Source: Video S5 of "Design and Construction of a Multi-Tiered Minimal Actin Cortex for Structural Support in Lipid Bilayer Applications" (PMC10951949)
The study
A cell-free system. The authors attach actin filaments to a lipid bilayer supported on glass, through biotin and a linker protein of the avidin family, and image the assembly by fluorescence microscopy. They vary linker, salt and time.

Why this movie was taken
It follows the building of an actin layer as filaments are supplied in aliquots. Filaments are polymerised from purified rabbit skeletal muscle actin (unlabelled, biotinylated and rhodamine-labelled monomers, 4:1:1) and stabilised with phalloidin. Red is rhodamine-actin; bilayer and linker are not separately shown. Single panel. The illumination mode may be printed: TIRF excites only a thin region above the glass (about 500 nm or less), widefield also shows filaments in the solution above. In some experiments the authors photobleached earlier filaments before adding more; whether that was done here is not stated, nor are this movie's linker and salt. The printed clock runs from 15 s to 20 min; playback may not be uniform. Scale bar 10 µm.

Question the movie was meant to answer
How do filaments arrive at and associate with the surface over time and with further additions, and how do they appear there?

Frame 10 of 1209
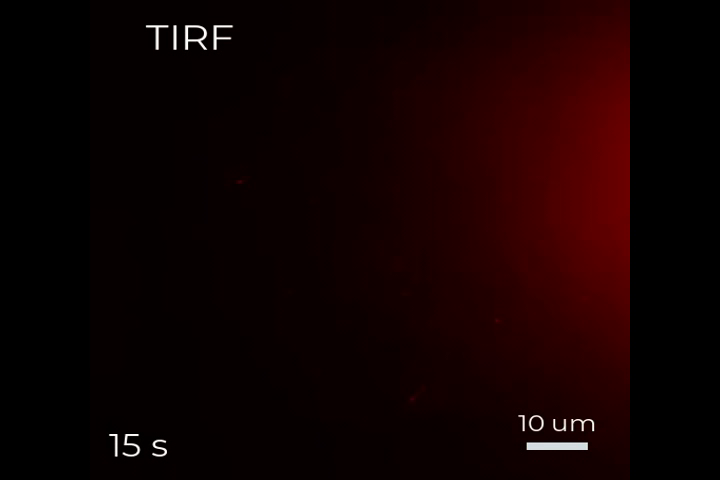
The system is a minimal, cell-free stand-in for the actin cortex: stabilised filaments tethered to a fluid lipid bilayer on glass. About one actin subunit in six carries biotin, so each filament has many potential attachment points. An avidin-family linker, with several biotin sites, can bridge those subunits to biotin on the bilayer. Phalloidin strongly suppresses depolymerisation, and the filaments are pre-formed, so the layer should build by capture from solution rather than by growth on the membrane. A filament must diffuse down and make a first bond; further bonds along its length should then pull it flat and make release unlikely. The experiment asks how quickly this happens, and how filaments arrange themselves as more are supplied.

At 15 s the membrane is almost bare. TIRF reports rhodamine-actin only close to the glass, and just three or so faint specks stand out, one slightly elongated, about 2–3 µm long. These are probably short filaments, or parts of filaments dipping into the evanescent field; one frame cannot say whether they are tethered. The broad, featureless glow on one side resolves no filaments and may be uneven illumination or stray light exciting actin in solution, so I would not read it as a bound layer.

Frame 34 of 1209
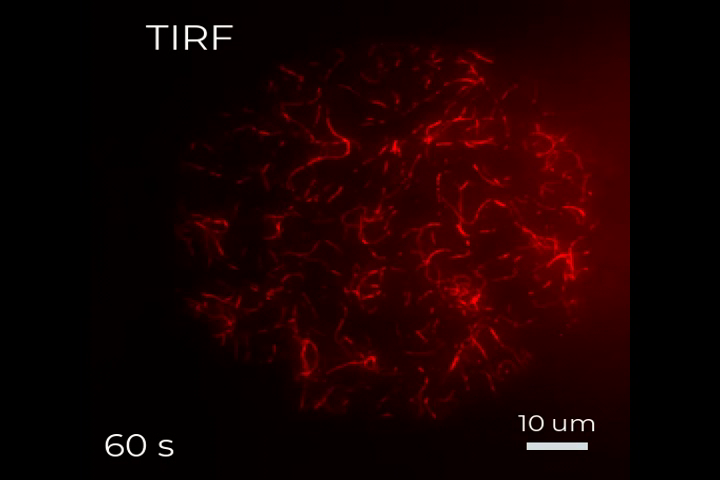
The membrane is now capturing filaments quickly. From a nearly bare surface, a few dozen are within TIRF range by 30 s, and by 60 s well over a hundred separate segments lie across the illuminated disc (its round edge is probably the limit of illumination). Long filaments appear between 15-s samples, some about 10 µm or more, which fits landing of pre-formed filaments and is hard to explain by growth.

Once down, most stay put: an arc, a looped filament and a tangled clump seen at 30 s keep their places to 60 s while others land among them. That suggests several biotin–linker bonds per filament, although the bonds themselves are not visible. The arc also gains a tail, either more of that filament settling or a neighbour arriving.

Phalloidin-actin has a persistence length above 10 µm, so hairpins and rings only 2–5 µm across are strained shapes, probably pinned as filaments landed. The clump may have arrived already entangled. Orientations show no common direction.

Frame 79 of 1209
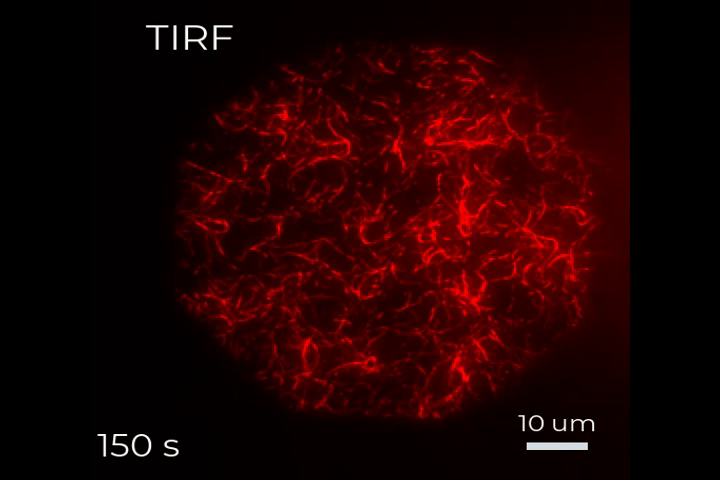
Capture continues, but it is slowing as the scattered filaments become a crowded, crossing layer. Most of the conspicuous additions come by about 105 s; later ones mainly thicken existing patches and add fainter segments to the gaps. Depletion of the aliquot would explain this, and the weaker glow beside the disc fits, though bleaching or illumination drift could also dim it. Fewer open tether sites is another possibility.

The bound filaments stay put: the bent arc, the closed loop and the small ring with its tail keep their places and shapes. They neither slide together nor straighten, so on a fluid bilayer their multiple attachments probably make them very slow to move or relax.

Coverage is uneven. A dense clump appears between 75 and 90 s where a few filaments already lay, too abruptly for gradual gathering on the membrane. A pre-entangled mass probably landed there; free linker arms could also bridge biotinylated filaments, but the movie cannot show such bonds.

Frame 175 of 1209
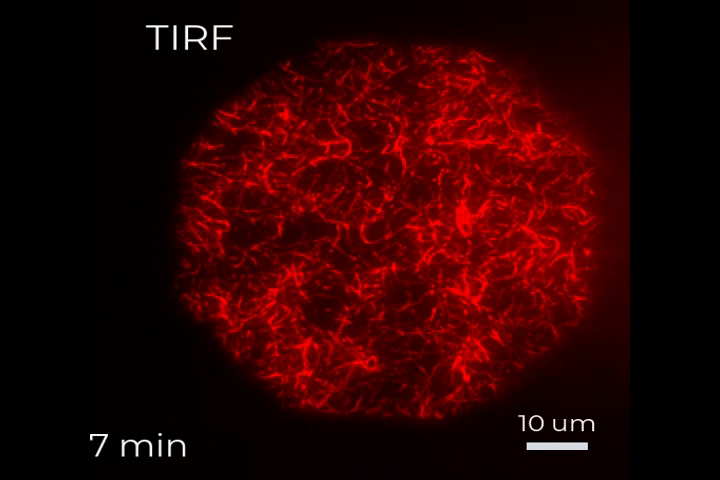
The membrane is still capturing filaments at 7 min, so neither the solution nor the tether sites were exhausted at 150 s. A dense patch builds toward the lower left edge between about 150 and 210 s. After that the layer keeps thickening at a low, nearly steady pace: mean rhodamine signal climbs by roughly a tenth from 210 to 315 s, and again by about a tenth from 315 s to 7 min, with the 6-min image on the same gradual rise. A fresh aliquot would more likely give a jump, so slow continued landing is the simpler explanation.

Many newcomers appear as short segments of about 1–3 µm lying among older filaments. Short filaments may fit the remaining space better, or crossings may hide the true lengths of longer ones.

The bent arc and the ring with its tail persist, so their attachments hold for minutes. The long horizontal bundle also keeps its place and its brightness, and stands out less only because actin gathers around it.

Sparse areas 5–8 µm across survive despite new arrivals nearby. Local scarcity of linker, bilayer defects or chance could keep them open; the movie cannot separate these. Either way, bound filaments do not visibly spread into them.

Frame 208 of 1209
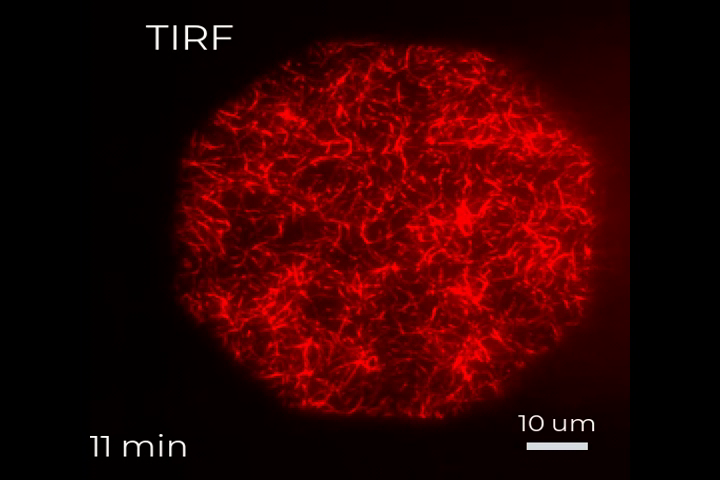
The membrane keeps capturing filaments from 7 to 11 min, but gradually, far from the rush of the first minute. Most additions are short segments of about 1–3 µm that slot between filaments already bound, and the diffuse rhodamine signal between them also rises, probably from filaments too crowded to resolve or hovering just above the layer. A few longer ones still find room, such as a curved filament near the right-hand rim from about 9 min. No abrupt jump marks a new aliquot, although a modest addition could be hidden in this steady gain.

Some sparse areas from the previous note are now filling, notably in the lower middle of the layer, so at least those retained usable tether sites. That weakens linker scarcity or bilayer defects as the explanation there and favours chance, though other gaps remain.

The bent arc, hooked filament and ringed tail hold their shapes, while the dense clump gains neighbours at its margin. Coverage therefore grows mainly by new landings, without visible rearrangement of the bound layer.

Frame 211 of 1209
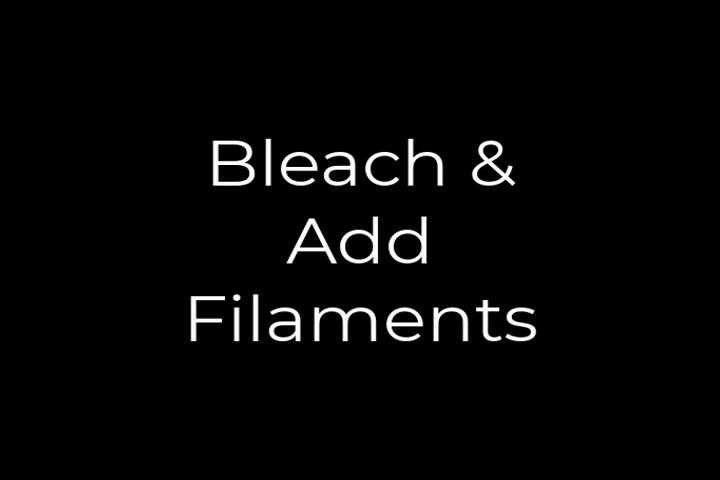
The membrane itself is not shown here: a title card announces that the experimenters bleach the layer and add filaments, so the loss of signal says nothing about detachment. It does settle that earlier filaments were bleached in this movie. Because the card marks an addition explicitly, the gain up to 11 min now looks more like slow capture from the first aliquot, although an unmarked addition cannot be excluded.

Bleaching destroys rhodamine's fluorescence but should leave most filaments tethered, still occupying linker sites and space. Signal that returns should therefore mainly report newcomers, and their landing places will test whether a crowded layer can still accept filaments. Three cautions apply. Incomplete bleaching would leave old filaments faintly visible, unbleached filaments remaining in solution could land alongside the new ones, and strong illumination can sever labelled actin in other preparations, so some old filaments might be damaged or released.

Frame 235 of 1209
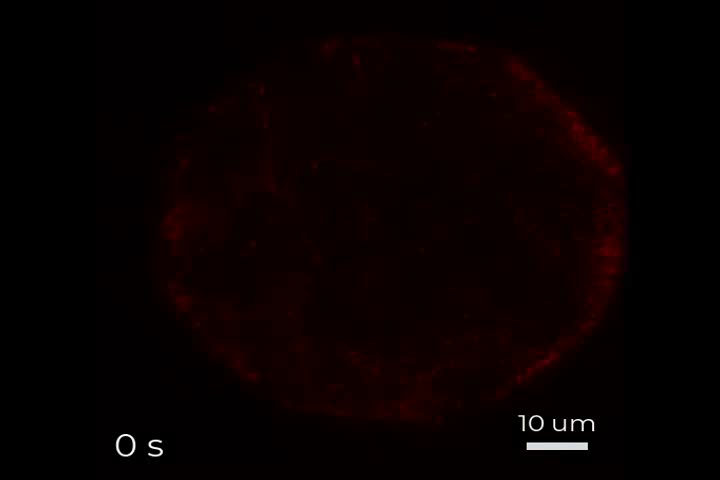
The old actin layer is now mostly dark rather than gone: its rhodamine has been bleached across the illuminated disc, giving a near-blank background at a clock reset to 0 s. Signal survives mainly as a patchy rim, strongest along the right side, where weaker light at the edge probably bleached the filaments less. That remnant supports the earlier reading of the round boundary as an illumination limit, and argues against wholesale loss of the layer, though detachment within the dark interior cannot be excluded.

The distinct rim also suggests that unbleached filaments have not spread far into the centre, consistent with multiply tethered, slow filaments; the time since bleaching is not given. Inside, only dim specks and a faint streak remain, probably bleaching residue, although early newcomers are possible. No wave of landing is visible yet. New signal should be judged in the interior, since the rim already carries older fluorescence.

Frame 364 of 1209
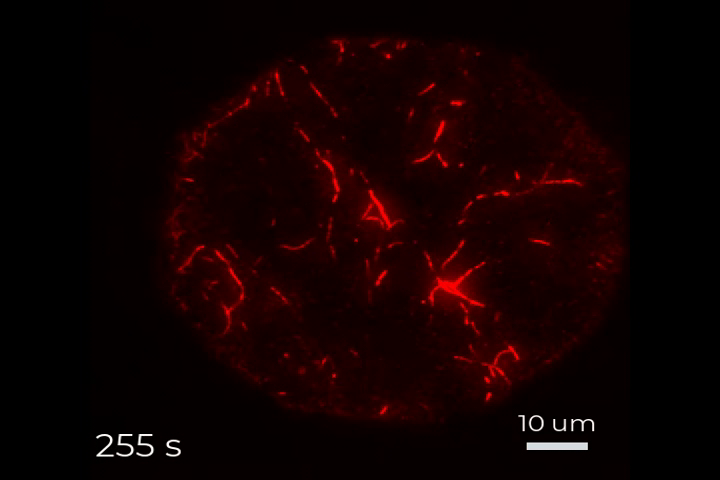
The membrane still accepts filaments, but far more slowly than when bare: about a dozen segments brighten in the bleached interior by 75 s and several dozen by 255 s, against over a hundred within 60 s in the first round. Holding them is not the problem. From 2 min onward nearly every segment is still in place a minute later, so the slow step is making a first lasting bond. The dark older filaments probably occupy linker sites and crowd the surface, although a smaller or poorly mixed aliquot could also slow capture.

Attachment now looks stepwise. In the centre, a few dashes in a line become one bright, continuous strand between 120 and 165 s, and the left arc lengthens piece by piece. Phalloidin makes growth unlikely; filaments are probably tethered at a few points, then settle into the evanescent field, with dashes marking stretches still held above it, perhaps over older filaments.

A star-shaped cluster begins as a single bright rod that lands between 75 and 90 s, branches by 105 s and then gains arms at that fixed hub. Its halo suggests actin above the surface, so either a hanging clump is settling or newcomers are joining filament-to-filament, possibly through linkers.

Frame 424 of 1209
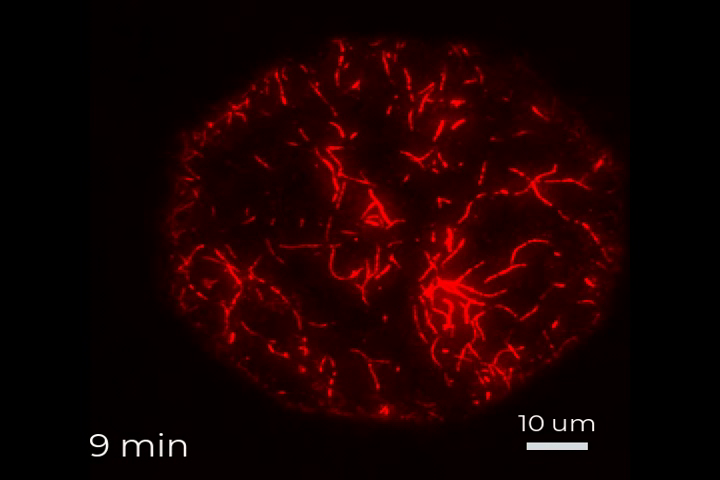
The membrane goes on capturing filaments, still far more slowly than when bare: well over a hundred segments are bound by 9 min, a number the first round passed within 60 s. Much of the gain falls after 315 s, but that is a longer stretch of time: newly covered area accumulates at about the same pace before and after, so supply and usable sites are holding up rather than improving. Loss is rare, with nearly all segments still present a minute later.

Landing is clearly uneven. The star-shaped hub stays fixed while arms and curved filaments fill in around it, mostly between 315 s and 8 min, yet dark patches several micrometres wide persist nearby. Either a loose network hanging above the hub is settling outward, or bound filaments catch newcomers, perhaps through linker arms; the lasting halo favours some actin still held above the surface.

Individual filaments again come down piecemeal. The arc to the right of the hub lengthens from about 3 µm into a long hook, and a curved strand left of the hub joins up from fragments by 315 s, as expected if attachment spreads along a filament from its first contacts. Older segments stay in place.

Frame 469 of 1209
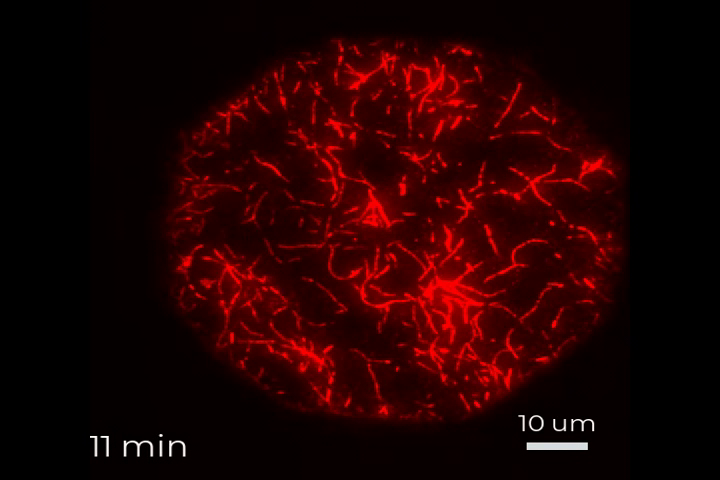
The membrane keeps capturing filaments, somewhat more slowly after 11 min, and the second layer is becoming a crossing network. The printed clock runs to 14 min and then reads 11; because the layer is denser than at 14, that label is probably wrong and I would not take a rate from this last step.

Growth is strongest around existing clusters. The tangle near the upper edge gains curved and branching segments, the lower-left patch thickens from about 11 min, and a new small star forms at the right rim by 13 min. This again fits newcomers catching on filaments bound in this round, perhaps through linker arms, or loose clumps settling. Yet isolated filaments also land in sparse areas, including a nearly straight one about 8 µm long at upper right by 14 min, so direct capture by the membrane continues.

Between 10 and 13 min a curved strand extends piecewise from the central cluster to the star-shaped hub, as expected from progressive settling. Some dashed filaments elsewhere stay dashed, so settling can stall, perhaps over bleached filaments, or labelling may be uneven.

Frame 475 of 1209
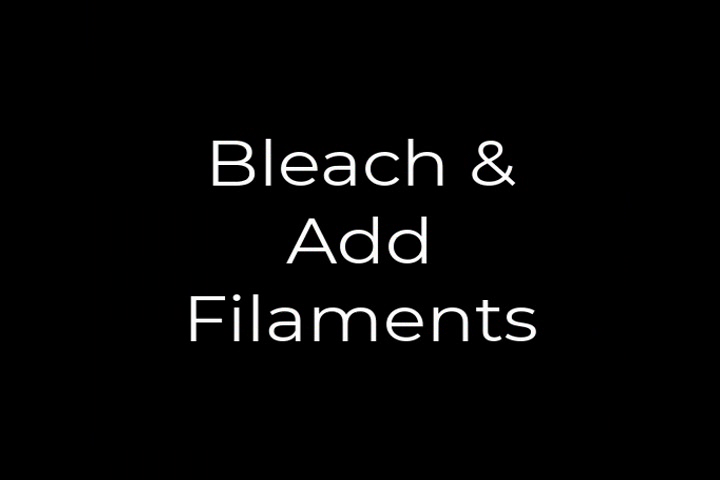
The actin layer is not visible here: a second card says the experimenters bleach again and add a third aliquot, so the dark screen tells us nothing about detachment. The second layer was still open when this round ended, with dark patches several micrometres wide between its clusters. Those patches are probably not bare membrane, since they should still hold dark filaments from the first round.

The third round can now test two ideas. If occupied linker sites and crowding slowed the second round, capture should slow again, though aliquot size and mixing could also change the rate. If bound filaments catch newcomers, fresh signal should gather where the star-shaped hub and the upper tangle stood, even though both should be dark. New filaments scattered without regard to those places would instead favour pre-formed clumps settling from solution. Signal left by incomplete bleaching would be brightest at the same hubs, so the first image after bleaching is the baseline that matters.

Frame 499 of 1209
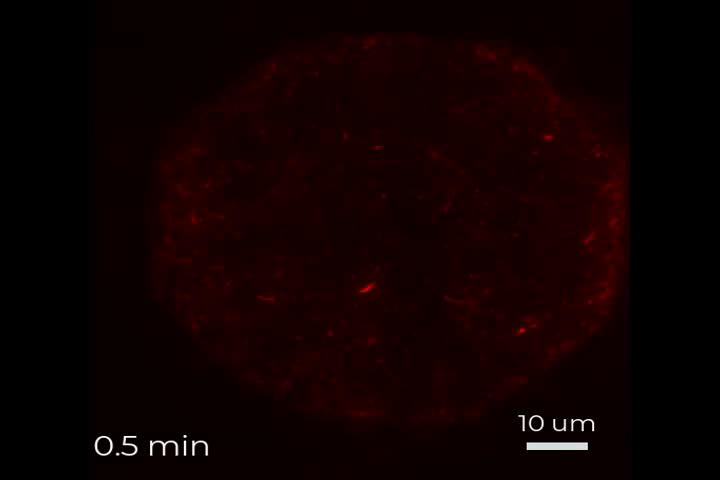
The third aliquot is reaching a membrane that now carries two rounds of mostly dark actin, and capture has barely begun. By the printed 0.5 min only about half a dozen segments, roughly 1–3 µm long, stand out inside the disc, whereas the bare membrane had a few dozen at 30 s. Occupied linker sites and crowding from two earlier layers would explain so slow a start, but aliquot size and mixing remain alternatives.

These segments cannot all be called newcomers. The first image already falls at 0.5 min, so the clean baseline I hoped for is missing, and faint specks and streaks could be actin that escaped bleaching. The brightest segment, below the centre, is the likeliest early arrival, though one image cannot prove it.

Neither a radiating star nor a dense upper tangle is visible, so bleaching largely silenced both and they show no rapid recapture yet. The glowing rim again probably holds weakly bleached older filaments.

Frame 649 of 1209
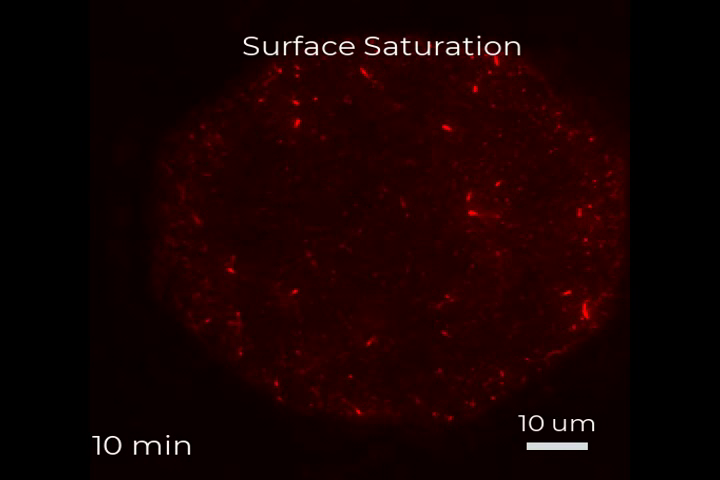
The membrane now takes up new actin slowly, and most early contacts are brief. Of the segments bright enough to follow, only about one in nine at 1 min is still there at 2 min, and over the next several minutes roughly half survive each minute, whereas nearly all did in the second round. The bright segment at 0.5 min is gone by 1 min, a curved filament right of centre and a straight one near the top are seen only at 1 min, and a bright segment present from 4 min shifts and turns slightly by 6 min, then is missing at 7. The segment I called a likely early arrival was therefore probably a visitor rather than a captured filament.

Some contacts do hold: a short bent filament at the lower right rim persists from 4 to 10 min, as do several specks, and the number of bright segments slowly rises. That argues against focus drift or general bleaching as the cause of the losses. Probably the older, dark filaments occupy or shield most linker sites, leaving newcomers with too few bonds to be pulled flat. The authors' caption, "Surface Saturation", agrees, although a weaker aliquot remains possible.

No dense cluster re-forms, so bound filaments are not capturing newcomers efficiently in this round.

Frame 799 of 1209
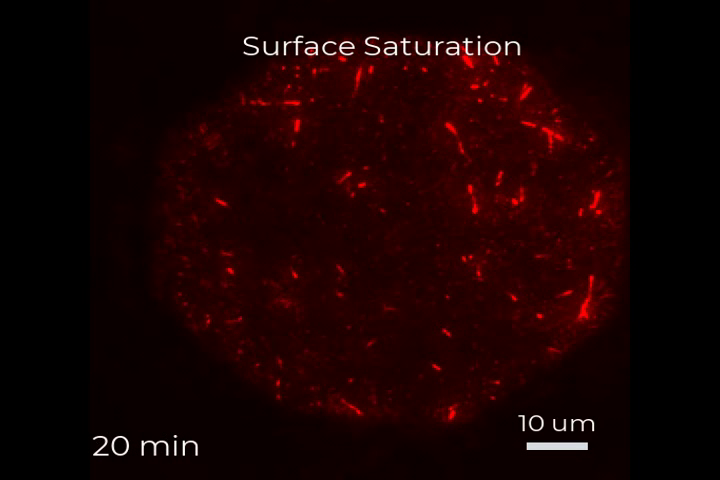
The crowded surface retains a growing minority of newcomers: several dozen segments stand out by 20 min, and the share still in place a minute later climbs from about three quarters to nine in ten as keepers accumulate. Capture remains well below the second round, which passed a hundred by 9 min, so "saturation" here looks like scarce, scattered sites rather than none.

Weak attachment is now visible in single filaments. The curved one at upper right is only a spot at 10 min; by 11 min a filament extends from that spot, and to 20 min its upper end keeps its place while the lower part changes bend and direction, as expected of a filament tethered near one end with a fluctuating tail. Right of centre, another spot persists; its sideways tail at 10 min is gone by 11, and a rod about 4 µm long, bright at both ends, stands there from 15 min. Probably a free tail found a second bond, though a newcomer could have landed there. The rod's lower end shifts by almost 1 µm by 18–20 min, so even this hold is not rigid. First-round filaments, by contrast, lay fixed in place, so older actin probably leaves too few sites for quick flattening.

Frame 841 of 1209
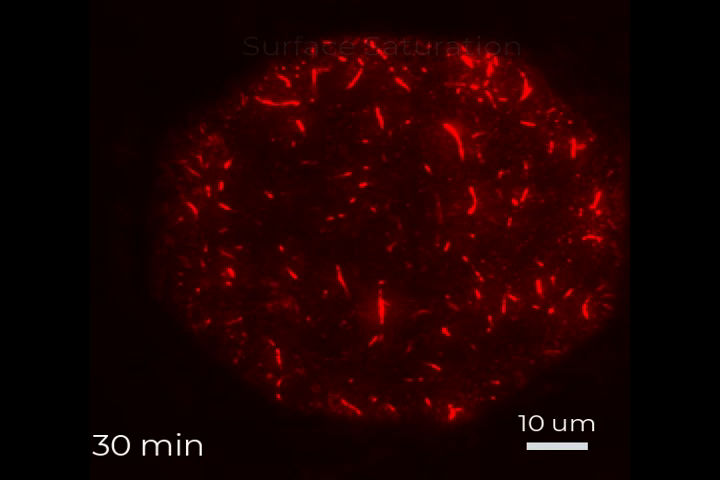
The crowded surface is still gaining actin, and somewhat faster than before. By 30 min roughly a hundred segments and specks stand out, against several dozen at 20 min, mostly short and scattered. An unmarked addition cannot be excluded, but the "saturated" surface is clearly still filling. The newcomers show no clear preference for the places where the second round's hub and tangle stood, so old clusters are not special landing sites now.

Some filaments are held more completely. The curved filament at upper right is a continuous, thicker and brighter arc with a halo by 25 min, and the rod with two bright ends has filled in as a bowed strand. Both may lie closer to the membrane along their length, or other filaments may have joined them; the arc's thickening and halo favour added actin there. Older actin thus delays flattening but need not prevent it. A filament below the centre appears by 25 min and lengthens from about 3 to 6 µm by 30 min; its halo suggests some actin still hangs above the surface.

Retention remains selective. A branched pair near the right rim is largely lost by 25 min, and a bright segment seen at 25 min is missing at 30, probably because these made too few bonds.

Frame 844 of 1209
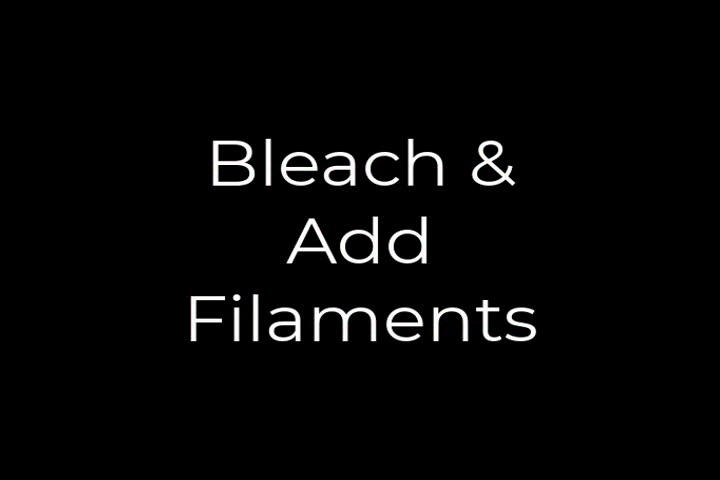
The actin layer is hidden by a third "Bleach & Add Filaments" card, so the dark screen does not mean filaments have let go. It marks a fourth aliquot going onto a membrane that should already carry three rounds of actin. Because the movie announces its additions, the gain up to 30 min more likely came from slow capture of the third aliquot than from an unmarked one.

That round ended with roughly a hundred scattered, mostly short segments and was still filling, so "saturation" had not become an absolute limit. The fourth can test why capture slowed. Scarce tether sites predict a similar or slower start, with brief visits and loosely held filaments; brisk capture would instead suggest that the third aliquot was weak. Repeated bleaching might also sever filaments or damage tethers. The first image after the card must serve as the baseline, since incompletely bleached filaments would reappear in their old positions.

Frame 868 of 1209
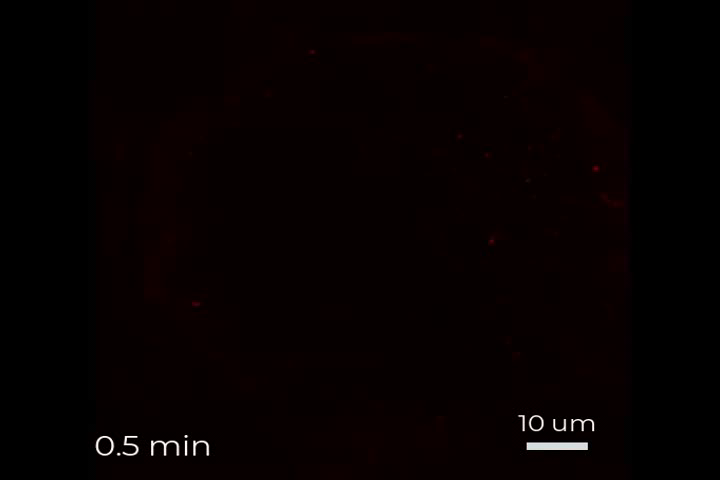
The fourth aliquot has met a membrane that should already carry three rounds of mostly dark actin, and almost nothing is bound yet. At 0.5 min only about half a dozen clear specks, most 1 µm or less, stand out with a few fainter ones. The middle of the layer is blank, and a faint bent piece about 4 µm long at the right rim is the only filament-like shape. The bare membrane held a few dozen filaments by this time, and the third round began with a few longer segments.

So slow a start fits scarce or shielded tether sites and weakens the idea that only the third aliquot was poor, though mixing and dose are still unknown. The whole image is darker than the first of the third round, even outside the illuminated disc, so dim filaments may be missed and the comparison is loose. The specks may be short newcomers, filament ends dipping toward the surface, or actin that escaped bleaching. The rim glow is also faint, perhaps from cumulative bleaching, so detachment cannot be read from it. Persistence and lengthening will show which specks are captured.

